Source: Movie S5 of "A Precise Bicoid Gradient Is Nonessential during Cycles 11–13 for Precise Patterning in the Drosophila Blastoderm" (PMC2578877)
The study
The authors place living Drosophila embryos in a microfluidic device, where flowing liquid holds the whole embryo at one temperature or its two halves at different temperatures. They film cytoplasm, nuclei and the maternal protein Bicoid, and stain for later pattern genes, to test how much patterning depends on the Bicoid gradient.

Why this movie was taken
It is the uniform-temperature control, at 23°C, for embryos given a temperature step. The embryo expresses Bicoid-eGFP (green; brighter means more Bicoid). Bicoid is made from maternal mRNA at the anterior pole. Single panel, whole embryo, multi-point array-scanning confocal with a 20x objective. Embryos were dechorionated, staged and mounted at about cycle 8-9. The methods give a stack every 45 s during nuclear cycles 11-13 and every 3-5 min outside that window, so frames may not be evenly spaced. No clock or scale bar is printed. The caption does not state orientation; anterior is on the left in the companion movies.

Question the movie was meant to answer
How is Bicoid distributed along the embryo, and does this change over time, at uniform temperature in the device?

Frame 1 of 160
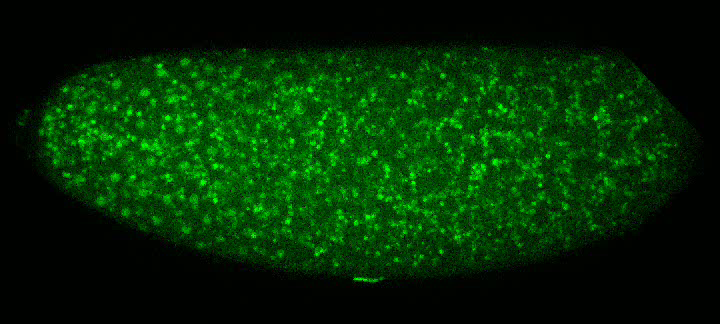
The embryo is a syncytium: its nuclei divide in near-synchrony in a shared cytoplasm with no membranes between them. In other work, maternal *bicoid* mRNA held at the anterior pole is translated there, and the protein spreads and is lost as it goes, forming a concentration gradient. Bicoid is a transcription factor, so interphase nuclei import and concentrate it, and their Bicoid level helps decide which gap genes, such as *hunchback*, they switch on. This embryo stays at 23°C throughout, so it shows how the gradient behaves without a temperature step.

At this moment Bicoid-eGFP already appears to be in nuclei near the presumed anterior pole, where soft, round, widely spaced bodies stand out from the cytoplasm. Their wide spacing suggests few nuclei have reached the cortex, probably around cycle 9-10, with several divisions still to come. Toward the posterior, such bodies are hard to pick out, as expected if Bicoid is low there.

Smaller, sharper grains lie along the whole embryo, often in clusters, and are probably autofluorescent yolk rather than Bicoid. They make overall brightness a poor measure of the gradient, so the nuclei are the better readout. One frame cannot show whether the gradient is still building.

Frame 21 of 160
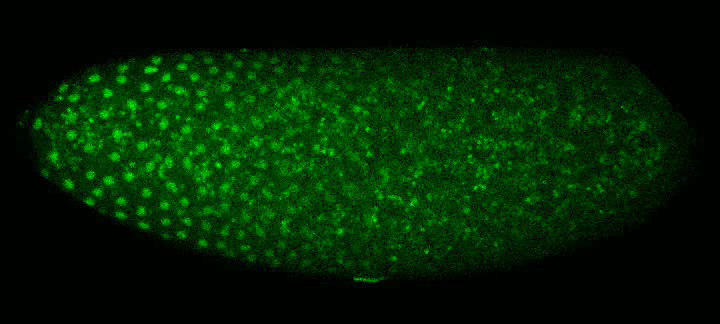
The anterior nuclei have probably gone through a mitosis and re-formed. Early in the interval their Bicoid-eGFP signal dissolves into the cytoplasm, as expected when the nuclear envelope becomes permeable and imported protein escapes. After a long stretch without distinct nuclei, small, compact ones reappear, first at the anterior pole and its flanks, and then enlarge, as daughter nuclei do when they resume import. They are also more numerous and closer together than before, which favours division over nuclei simply drifting out of focus, although chromosomes are unlabelled.

The gradient is now legible in the nuclei: Bicoid is strongest near the presumed anterior pole, supporting that orientation, and fades until nuclei are hard to distinguish before mid-embryo. Nuclei beyond are probably present but hold too little Bicoid to stand out.

Yolk grains fade along the whole embryo, at least as much posteriorly as anteriorly. Yolk sinking as clear cytoplasm and nuclei take over the cortex could explain this, but so could bleaching of its autofluorescence. Clearer nuclei therefore need not mean more total Bicoid; re-import, surface position and a fading background could explain the change.

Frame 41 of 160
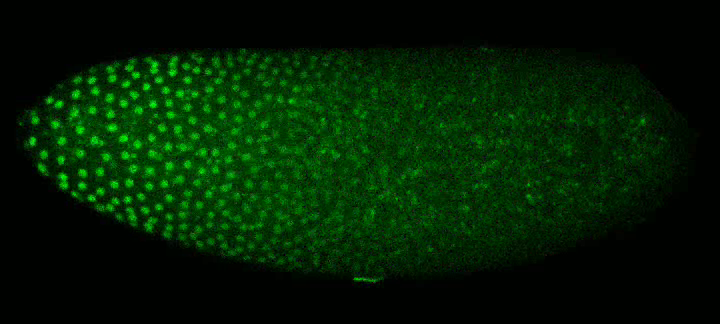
The anterior nuclei have passed through another mitosis, releasing Bicoid-eGFP into the shared cytoplasm and then taking it up again. Release is not simultaneous: nuclei at the anterior pole fade while those nearer mid-embryo still hold their signal, so mitotic entry probably sweeps inward from the pole. In other work, such waves reflect Cdk1 activity spreading through the syncytium.

While no nuclei are distinct, the anterior half stays modestly brighter than the posterior, but the diffuse signal is highest about a quarter of the way back rather than at the pole, and is similar near the pole and at mid-embryo. Yolk still contributes to it, so this mitosis cannot show whether the released protein keeps its slope or partly evens out before envelopes re-form.

Small, compact nuclei then return quickly, pole first, and swell as they import Bicoid. Near the pole they are roughly twice as dense as before, which strengthens the case for division and suggests about cycle 11-12. Bicoid-positive nuclei now fade out closer to mid-embryo, but less yolk background and better cortical positioning could reveal dim nuclei without the gradient itself having spread.

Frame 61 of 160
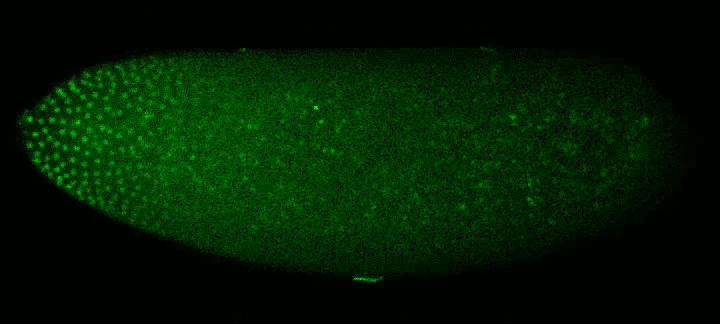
The embryo is leaving another mitosis, and the anterior pole leads on the way out as it did on the way in. Nuclei first swell and stay bright, then lose Bicoid-eGFP at the pole while those farther back keep theirs. The loss spreads toward mid-embryo until no nuclei are distinct. Compact nuclei then reappear first at the pole and so far fill only about the anterior quarter. This order supports a travelling mitotic wave, with exit following entry, probably because each region runs through a mitosis of similar length.

The sharp edge of nuclear Bicoid is therefore not a shortened gradient. Nuclei beyond it were clearly Bicoid-positive before mitosis, and the cytoplasm there still holds diffuse signal, probably released protein awaiting re-import. Among the re-formed nuclei the cytoplasm is darker, as expected if import is draining it.

These nuclei are about twice as dense as before, as expected after one more division, so probably cycle 12-13.

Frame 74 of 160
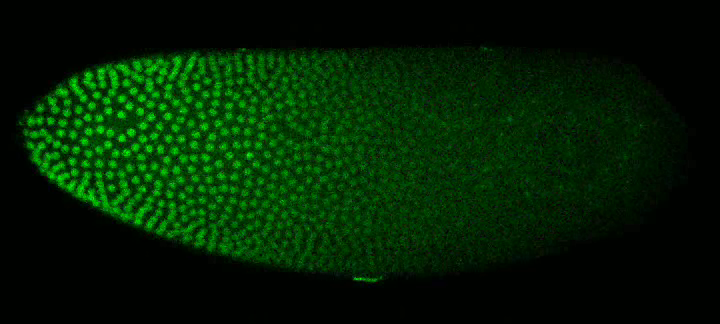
The embryo has completed the return to interphase, and its nuclei are refilling with Bicoid-eGFP. Re-formation continues from the anterior pole to about mid-embryo, where nuclei emerge from what had been diffuse signal. This confirms that the earlier sharp edge was a front of mitotic exit, not the end of the gradient.

Anterior nuclei swell and brighten rapidly at first, then change little over the last part of the interval. Their arrangement stays recognisable throughout, so they are growing and importing rather than dividing. The cytoplasm between them darkens, while a small nucleus-poor patch near the pole keeps more diffuse signal, as expected if import drains cytoplasm locally.

With re-formation no longer advancing noticeably, nuclear Bicoid now declines smoothly and fades just past mid-embryo. This slope probably reflects the local Bicoid supply more than time since mitosis. Posterior yolk grains also fade, perhaps as returning nuclei and clear cytoplasm reoccupy the cortex.

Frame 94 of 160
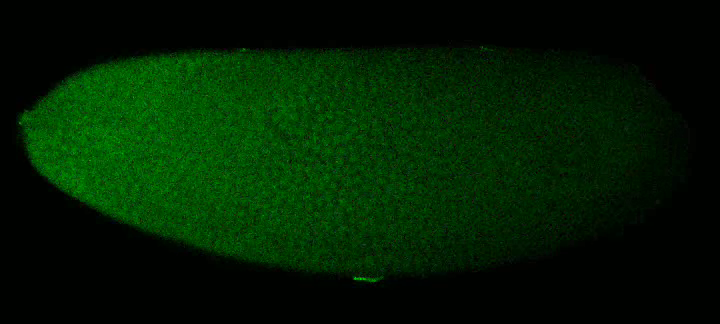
The embryo has held a steady interphase and then abruptly entered another mitosis. For most of the interval the anterior nuclei keep their positions and stay bright, and Bicoid-eGFP still fades just past mid-embryo. Uptake has therefore probably come close to balance with export and loss, and this cycle shows no obvious spread of the gradient. Nuclear Bicoid then disappears quickly as the cytoplasm between nuclei brightens, which fits release through permeable envelopes better than destruction.

Release begins almost together across the anterior quarter, but clears first about a fifth of embryo length behind the pole: nuclei there vanish while faint ones persist at the tip and clearer ones toward mid-embryo. This mitosis therefore probably starts beneath the pole and spreads both ways, unlike the previous two, which swept back from the pole itself. Now only faint nuclear texture remains near mid-embryo.

Released Bicoid still forms a smooth anterior-high slope, so free cytoplasmic protein keeps the positional difference without nuclei to hold it. Successive mitotic entries have come about 20, 24 and 43 frames apart. If frames are evenly spaced, this lengthening fits cycles 11, 12 and 13, so the next interphase is probably 14.

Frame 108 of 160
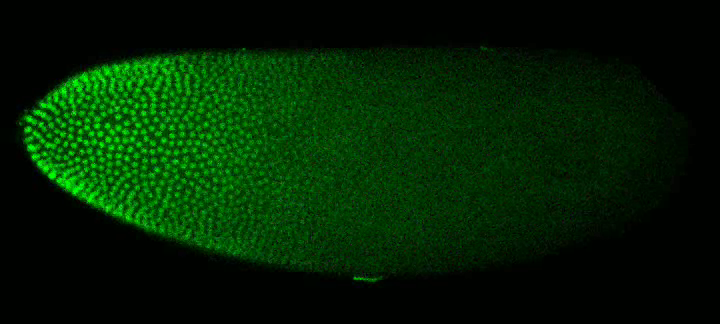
The embryo has completed another mitosis and is returning to interphase from the anterior pole backward. The last faint nuclei near mid-embryo vanish first, leaving Bicoid-eGFP entirely cytoplasmic yet highest anteriorly. At this nucleus-free moment the cytoplasm near the pole is about 40% brighter than in the previous mitosis, while mid-embryo is unchanged. The slope has therefore steepened, probably through more anterior Bicoid, though GFP maturation or a deeper clear cortex could contribute. Small, faint nuclei then appear at the pole and along one anterior flank, and re-formation spreads to about two-fifths of embryo length while the earliest nuclei swell and brighten within a few frames.

The cytoplasm between these nuclei darkens by about 15% as they fill, whereas farther back it remains diffusely bright. This fits rapid re-import of released protein better than a burst of new synthesis. Average anterior signal nevertheless rises, perhaps because nuclei also draw in protein from deeper cytoplasm.

Nuclear Bicoid currently ends short of mid-embryo probably because later nuclei are still re-forming, not because the gradient is shorter. Refilling spreads more slowly than release did and does not start where release started, so envelope re-formation and import rate, as well as mitotic entry, probably set this edge. The new nuclei are compact and about twice as densely packed, so this is probably cycle 14; a prolonged interphase without another mitosis would support that.

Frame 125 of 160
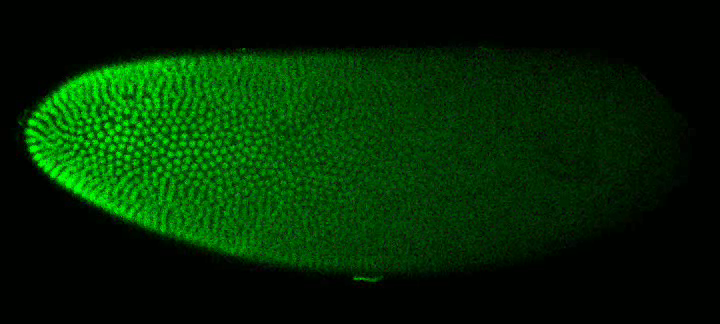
The embryo has finished nuclear re-formation and now holds an interphase. Nuclei reappear as far as about mid-embryo early in the interval, then the front stops. The earlier edge was therefore a front of re-formation, and nuclear Bicoid-eGFP again fades near mid-embryo, if anything slightly more anterior than in the previous interphase. More nuclei have divided the supply without spreading the gradient backward.

Anterior signal meanwhile rises by about a quarter. Nuclei facing the viewer brighten, but the space between them brightens more, so the nuclei stand out no better. Continued import alone would darken that space; more Bicoid in the cortex, or nuclei and cytoplasm overlapping in depth, explains it better. The posterior brightens far less.

Anterior nuclei keep their neighbours and show no new release, so they are not dividing. Those facing the viewer stay round, while those on the curved flanks and pole, seen more from the side, lengthen into streaks that partly merge. In other work, microtubules drive nuclear elongation perpendicular to the surface during cellularization, which would fit cycle 14. However, rows of overlapping nuclei made similar streaks on these flanks in the previous interphase, and the nuclei are also swelling, so elongation is only a guess.

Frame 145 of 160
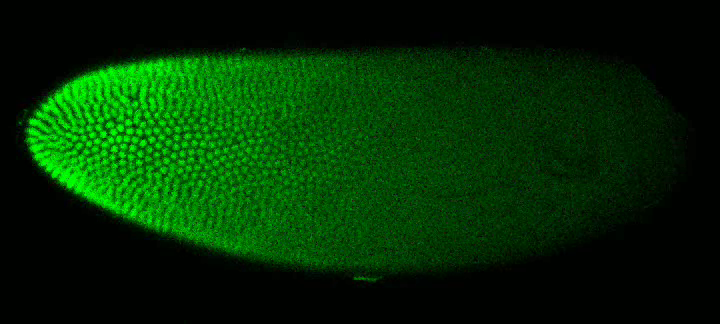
The embryo is still in the same interphase, which now outlasts the previous one in frame count. Anterior nuclei keep their neighbours, and none release Bicoid-eGFP or divide. This strengthens the case for cycle 14, when, in other work, rapid divisions stop and membranes grow down between nuclei. No membranes are labelled here, so cellularization remains an inference.

Nuclei facing the viewer stay round and closely packed, while those around the pole and flanks still form streaks pointing along the surface normal, hardly longer than before. Any further elongation is too small to separate from overlap on the curved surface.

Nuclear Bicoid still fades near mid-embryo, with no clear shift. The whole embryo brightens by about a tenth: nuclei, the cytoplasm between them and the nucleus-poor-looking posterior alike. Because the rise is not specific to nuclei or to the anterior, it does not show more import. A thickening clear cortex or maturing eGFP could explain it. In other work Bicoid peaks by about cycle 13 and then starts to fall (PMC6121778), but no such decline is visible yet.

A faint dark arc becomes clearer toward the posterior; it may be a surface or yolk boundary, but its identity is uncertain.

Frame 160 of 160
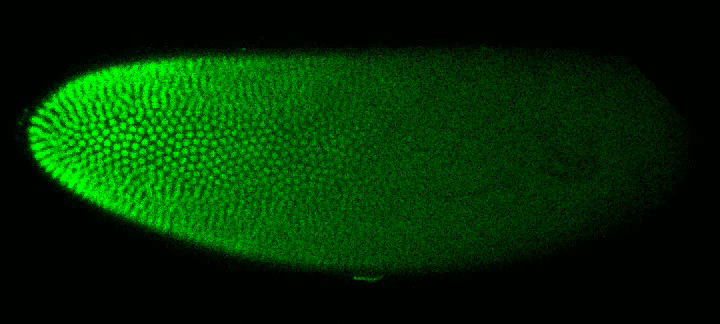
The embryo ends the movie still in the same long interphase, with little visible change. This interphase has now lasted nearly twice as many frames as the previous one, and anterior nuclei keep their neighbours without releasing Bicoid-eGFP, which further favours cycle 14. Nuclei on the pole and flanks stay drawn out along the surface normal and lengthen slightly at most, and no furrow marks the start of gastrulation.

Nuclear Bicoid still fades near mid-embryo, and the anterior signal, which had been climbing, levels off. The gradient therefore keeps its extent while supply probably balances loss. In other work *bicoid* translation has almost stopped by the end of cycle 14 (PMC13728150) and Bicoid falls, but no decline is evident here. Eight-bit saturation of the brightest anterior nuclei or still-maturing eGFP could hide a small one. Posterior signal dims by only a few percent; because nuclei are not distinct there, fading yolk autofluorescence or bleaching could explain this as well as Bicoid loss.

Across the movie, each mitosis empties the nuclei and each interphase refills them, yet the anterior-high distribution persists. At uniform 23°C, Bicoid moves between nucleus and cytoplasm every cycle and its anterior signal grows, while the position where it fades changes little.

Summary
The embryo is a syncytium in which Bicoid-eGFP moves between shared cytoplasm and nuclei. From known biology, Bicoid is made near the anterior pole and lost as it spreads. Interphase nuclei import it; mitosis releases it.

With no clock, times are frame numbers. Sparse anterior nuclei already appear to hold Bicoid at frame 1. Nuclei empty and refill four times, with release near frames 3, 23, 47 and 90 and refilling from about frames 15, 35, 59 and 101. They return more numerous, roughly doubling each time they can be counted. The gaps between releases, about 20, 24 and 43 frames, lengthen as expected for cycles 11-13, so these are probably mitoses 10-13, although chromosomes are unlabelled. Release and uptake travel along the embryo, so the visible edge of nuclear Bicoid briefly marks cycle timing. From about frame 101 to 160 the embryo stays in one long interphase, probably cycle 14. Its side-view nuclei look elongated, though overlap contributes, and no gastrulation furrow forms.

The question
Bicoid is highest near the presumed anterior pole and declines smoothly until nuclei no longer stand out near mid-embryo. Its location within the cell changes every cycle, between nuclear (frames 41, 125) and cytoplasmic (frame 97), but the anterior-high distribution persists. The fade-out position is stable to within about a tenth of embryo length from frame 45 to 160, lying slightly more anterior in the last interphase.

Its strength does change. With nuclei empty, signal near the pole is about 40% higher at frame 97 than at frame 55, while mid-embryo is unchanged. Anterior signal climbs again after frame 101 and levels off by about frame 150. Part of the last rise occurs along the whole embryo, so it is not all Bicoid.

The movie answers the question partly. Extent and cycling are clear. How much of the anterior rise is new protein, rather than eGFP maturation or clearing of cortical yolk, is not. Yolk hides the early gradient, and partial saturation and undetectable posterior nuclei prevent measuring decay length.

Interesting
1. The last release, around frame 90, begins across the anterior quarter and clears first about a fifth of embryo length behind the pole, spreading both ways; the two before it swept back from the pole. Refilling then spreads from the pole, about three times more slowly. Mitosis may start where Cdk1 activity rises first, while envelope re-formation and import set the return. I am moderately sure of the order, but not the cause, and posterior waves would be invisible. Histone-RFP with a Cdk1 sensor would test this.

2. The cytoplasm keeps an anterior-high slope while nuclei are absent (frames 94-99). Nuclear trapping is therefore unnecessary over one mitosis, probably because released protein moves too little to even out. I am confident of the slope, less of the reason. Measuring Bicoid mobility and prolonging mitosis with colchicine would test it.

3. Anterior signal rises and then plateaus in the last interphase, although other work reports Bicoid falling through cycles 13-14 (PMC6121778). Maturing eGFP, a changing cortex or saturation may mask a loss, or the movie may end too early. My confidence is low. Timed, unsaturated volume imaging with a membrane marker, continued into gastrulation, would distinguish these.

